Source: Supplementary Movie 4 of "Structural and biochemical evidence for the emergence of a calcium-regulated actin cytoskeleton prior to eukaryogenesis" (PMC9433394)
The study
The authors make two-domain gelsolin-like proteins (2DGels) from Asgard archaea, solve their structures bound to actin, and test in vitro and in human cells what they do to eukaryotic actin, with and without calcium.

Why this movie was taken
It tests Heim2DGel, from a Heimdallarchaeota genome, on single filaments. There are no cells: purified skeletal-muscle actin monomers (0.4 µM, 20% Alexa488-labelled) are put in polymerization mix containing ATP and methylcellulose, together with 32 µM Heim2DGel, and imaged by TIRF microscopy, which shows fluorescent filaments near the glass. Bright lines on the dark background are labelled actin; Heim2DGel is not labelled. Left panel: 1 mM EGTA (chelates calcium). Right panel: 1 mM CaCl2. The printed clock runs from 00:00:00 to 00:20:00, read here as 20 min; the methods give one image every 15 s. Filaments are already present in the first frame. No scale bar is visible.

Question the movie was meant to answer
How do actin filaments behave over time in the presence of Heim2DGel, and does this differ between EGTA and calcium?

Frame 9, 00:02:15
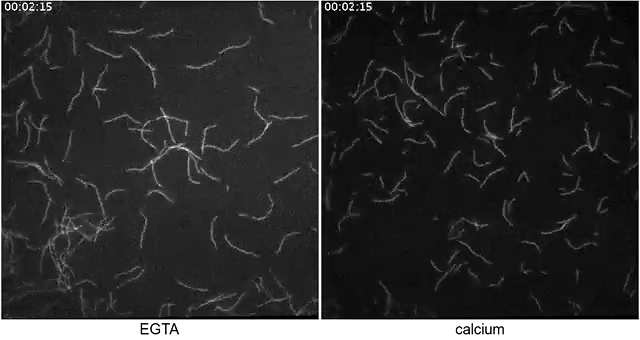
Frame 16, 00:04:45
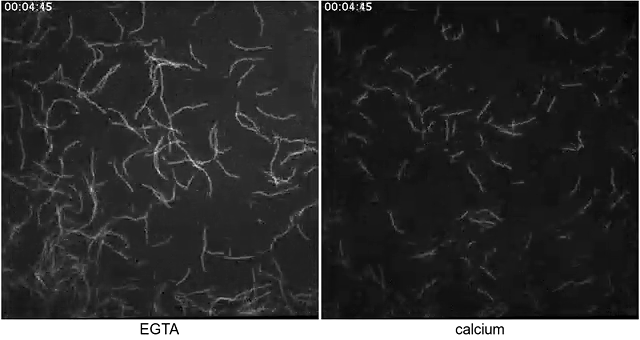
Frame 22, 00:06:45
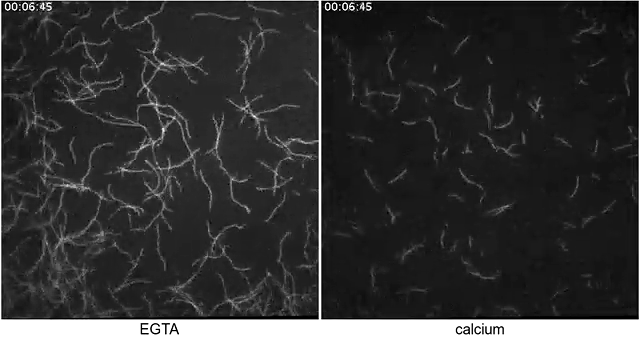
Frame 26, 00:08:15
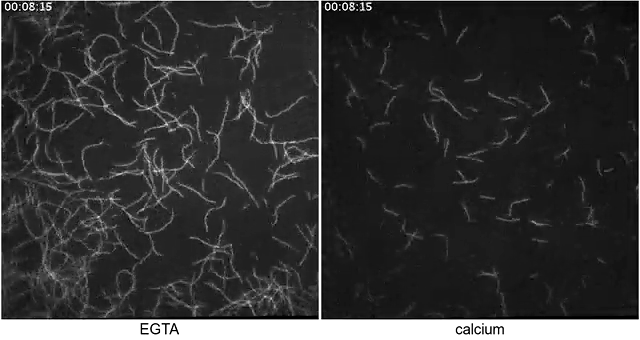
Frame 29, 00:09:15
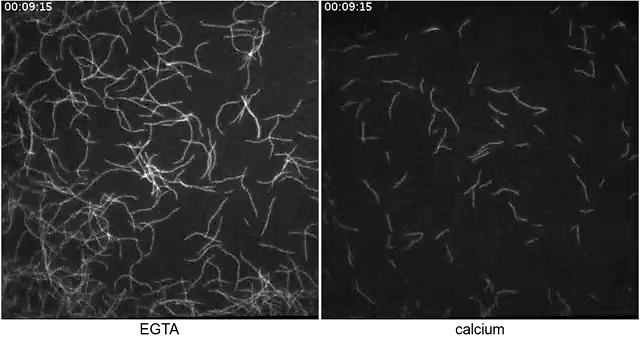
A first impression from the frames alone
A contact node keeps re-forming at nearly the same place for more than ten minutes while its filaments and arm shapes change. Seen: a branched junction is present here by 02:15. From about 06:30 to 15:45 almost every sampled image shows a star, knot, sheaf or strand waist within a small fraction of a filament length of one site. Its arms change direction and number, and it opens and closes. After about 16:15 it is much looser. The notes logged these as separate stars that formed and dispersed, and concluded that nodes arise wherever filaments meet. The constancy of the site weakens that conclusion. Inference: something may hold or recapture filaments there, such as a sticky spot on the glass, one pinned filament, an actin/Heim2DGel aggregate, or a local group of short-lived Heim2DGel bridges. Entanglement alone should let the junction wander as freely as its arms.

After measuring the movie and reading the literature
A long-lived actin crossing, with cause untested
In one field of growing actin filaments, one crossing point stays within about a quarter of a filament length for nine minutes while its filaments rearrange; it is unusually persistent for its panel, but what holds it, if anything, cannot be told from this movie.

What is missing comes first: there is no actin-only movie, Heim2DGel is unlabelled, and filaments were not followed individually at 15 s intervals. The cause of the node is therefore untested, and everything below concerns one node in one panel.

The node is real. From frame 21 to frame 48 (06:30-15:45) a bright feature lies within 10 px of one point in 28 of 28 frames, and a very bright one in 26 of 28, where a typical position scores 2 and 0. Tracked, it has the second smallest spread of 63 junctions, 5.9 px, and the highest brightness; this holds for search radii of 6-14 px but weakens at 18 px. Its shape passes from star through loops and sheaf to strand waist. Two parts of the claim fail. The 02:15 junction was about one filament length away, and the later site was occupied in only 4 of 12 frames before frame 21. The site also moves about 9.5 px around frame 30.

Does something hold it? The evidence is divided. Surrogate movies that copy the space-time correlations of the node-free part of the panel give similar mean brightness and similarly tight tracks, and 7 of 18 contain a site occupied in all 28 frames. Yet none of 18, nor of 7 whole-panel surrogates, has one very bright in 26 frames, and track brightness exceeds 13 of 13 node-free surrogates though not all whole-panel ones. In the calcium panel two spots leave cores of 8-10 px area, and at one of them filaments end on or pivot about a point; the EGTA node leaves a 99 px smear. That speaks against a single sharp pin, not against a sticky patch, and single-pixel coverage is similarly high. Persistent sites occur with Loki2DGel by both measures and with MKD1-2DGel by one only.

My reading, inferred at about even odds, is a slow vertex of a crowded layer. Methylcellulose bundles actin above 0.2%, forms asters at higher concentration, and the authors cite excluded volume here. They report no bundling by Heim2DGel in sedimentation. The argument that entanglement alone must let the junction wander is not established.

The paper uses this movie only for elongation rates and shows only 0 and 20 min. An actin-only movie with methylcellulose, labelled Heim2DGel and faster imaging would decide.

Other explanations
Surface anchor or pinned filament: about 0.25. For: panel outlier, high single-pixel coverage, and pin-like behaviour occurs in this assay (2 spots in the calcium panel). Against: core about ten times larger in area than those spots, 9.5 px shift, changing star, loop and strand forms. A broad sticky patch is not excluded.
Weak, short-lived Heim2DGel bridges: about 0.12. For: 32 uM protein. Against: authors report no bundling in low-speed sedimentation (Supplementary Fig. 6a, viewed; 1:1 ratio, and a pelleting assay would miss weak links); crystal shows one bound actin; persistent sites also with Loki2DGel. Heim2DGel is unlabelled.
Actin or Heim2DGel aggregate: about 0.08. No fixed bright speck seen; an unlabelled one would be invisible.
Artefact (drift, repeated frames, scaling) or other: about 0.05. All 59 frame differences are non-zero, sampled drift is small, brightness is normalised per frame.

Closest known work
Nearest: PMC9481034 (opened): methylcellulose alone makes stable actin asters. Same: star-shaped nodes without a crosslinker. Differs: 2% methylcellulose deposited beside 11.9 uM actin, thick bundles, unchanged for months.
PMC2443286 (opened): methylcellulose above 0.2% bundles F-actin. Differs: 9.5 uM actin in bulk, no node tracking.
PMC6341221 (opened): CaMKII trapped at actin crossover junctions. Differs: a known crosslinker, stabilised filaments.
PMC8879693 (opened): tracer motion differs in entangled and crosslinked F-actin. Differs: bulk networks, DNA tracers.
What is left as new is small: one node, in short growing filaments under TIRF, that keeps its place for nine minutes while its arms change. I did not find that described in the passages read.

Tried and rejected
Random-shift null: everything beats it because it destroys network persistence; replaced by correlation-matched surrogates. Filaments within 5 px per frame: saturates at EGTA density (20% of the panel passes). Positive control: the calcium panel's top values (mean z 3.67, track z 6.42) exceed all 23 surrogates from a spot-free strip (maxima 2.9 and 4.6), but that strip is smaller and at the panel bottom, so this is only a rough check. Linking the 02:15 junction to the later node failed. Search radius 18 px weakens the Rg rank. Filament identity was not tracked, so recapture of the same versus new filaments is unresolved.

